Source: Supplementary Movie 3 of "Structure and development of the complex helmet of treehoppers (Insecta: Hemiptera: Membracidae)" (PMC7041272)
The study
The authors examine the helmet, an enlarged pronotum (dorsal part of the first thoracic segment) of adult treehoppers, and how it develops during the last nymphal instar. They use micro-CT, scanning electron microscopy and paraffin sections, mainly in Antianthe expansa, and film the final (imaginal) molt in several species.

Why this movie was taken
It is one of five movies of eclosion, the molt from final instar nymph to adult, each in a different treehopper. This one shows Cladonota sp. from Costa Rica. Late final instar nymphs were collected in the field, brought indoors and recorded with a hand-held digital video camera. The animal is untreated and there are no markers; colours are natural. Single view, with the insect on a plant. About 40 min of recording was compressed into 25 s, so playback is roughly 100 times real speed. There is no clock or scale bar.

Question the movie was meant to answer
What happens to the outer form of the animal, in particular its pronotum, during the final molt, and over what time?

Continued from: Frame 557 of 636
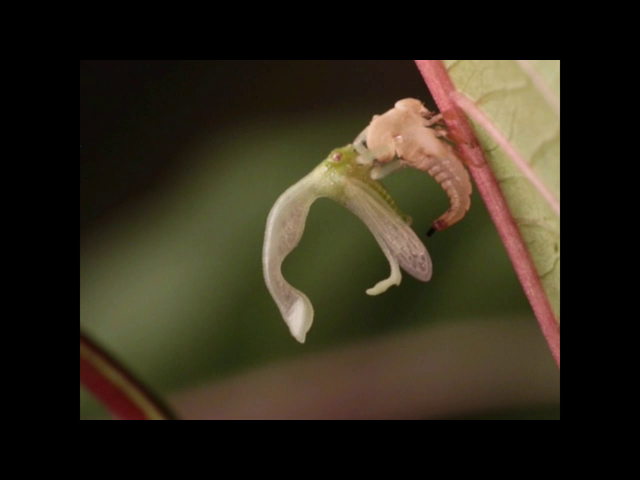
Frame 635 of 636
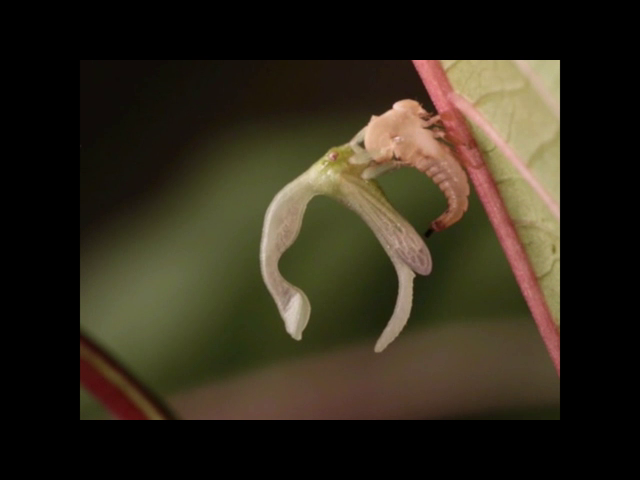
The adult finishes unfolding its helmet's posterior process, the last part to expand. Over roughly five minutes of real time the process tip moves about 45% farther from the eye, quickly at first and then slowing to very little gain. The hook swings open first, then the once opaque, stubby end lengthens and broadens into a smoothly curved, more translucent blade with a finely toothed edge. This again fits hemolymph pressure opening packed folds from base to tip.

The horn neither lengthens nor sags, which supports its expansion being complete; sustained pressure, early cuticle stiffening, or both could hold it. The wings close over the abdomen, hiding most of its segments, without lengthening, so this is folding to rest.

The legs still hold the empty skin, and the helmet stays pale, so tanning is not yet evident. In this movie, then, the helmet gains its form mainly by inflating and unfolding after release, within roughly 20 to 25 minutes, too fast for cell division to account for it.

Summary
The treehopper reaches adult form by freeing a soft, folded cuticle from the nymphal skin and then inflating it, probably with hemolymph pressure. Times assume 40 min over 636 frames; abrupt exposure or framing changes after frames 29, 81, 185, 201 and 431 suggest restarted recordings, so they are approximate. The nymph flexes its abdomen, straightening and then recurling it as the skin splits dorsally at about 3.5 min. By about 10 min (frame 165) the front of the adult is out, with its helmet horn and posterior process already distinct but small and crumpled. It then hangs partly emerged, its horn unchanged in reach, until its legs unfold and reach the old skin (frame 257, 16 min). Seconds later the abdomen slips free. Wings more than double in length by about 21 min. The horn lengthens from base to tip, mostly between 17 and 35 min, reaching more than twice as far from the eye, and the posterior process finishes by about 40 min as the wings fold over the abdomen. The abdomen shortens by roughly a third while the wings expand, as expected if it supplies fluid. The helmet stays pale, with no obvious tanning.

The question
The pronotum changes from a blunt nymphal lobe (frame 1) into a long, arched horn with a terminal paddle and a toothed, curved posterior process (frame 635). Uncovering takes about 13 min; expansion after release takes about 23 min more. Frames 165 and 257 show both outgrowths present but compact, 431 the horn partly unfolded, and 635 the near-final form. The movie answers the change of outer form clearly and the timing well, within the limits above. It answers mechanism only partly: the speed favours unfolding and stretching over cell division, but folds, epidermis and pressure are not seen. Other work fits this reading: the treehopper pronotum is complexly folded under the last nymphal cuticle before it expands (PMC9174728), and beetle horn primordia fixed in formalin still take their proper shape when blown up with air (PMC5655322). Hardening and final coloration fall outside the movie.

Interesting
First, wings, horn and posterior process finish lengthening in that order, the two helmet parts from base to tip. Local differences in folding or cuticle compliance could set this sequence. I am confident of the order here, unsure of the cause. It is not fixed across treehoppers: in the paper's Poppea movie the wings also spread before the helmet swells, but in Bocydium much of the helmet is already extended before the wings open. Inflating excised, unexpanded helmets with saline, as was done with air in beetle horns, would show whether order and shape are built into the cuticle; micro-CT would map the folds.

Second, the legs bear the body's weight after a long pause, while the helmet remains expandable for another 20 min. Leg cuticle may stiffen earlier than pronotal cuticle. Confidence is moderate, as muscle control could also explain the pause; indenting both cuticles at timed stages would test it.

Third, the horn's bulb shows a faint mottled network that becomes clearer as it expands (frames 475 to 635). It could mark hemolymph channels, tracheae or ties between two cuticle layers, or just surface sculpture. In other treehoppers the flattened rear of the pronotum has two layers, separate at eclosion and later joined by columns, with hollow, vein-like canals containing tracheae (PMC3260216), so channels or ties are plausible in the horn too. Confidence is low; dye injection and sections of freshly expanded helmets would distinguish these.

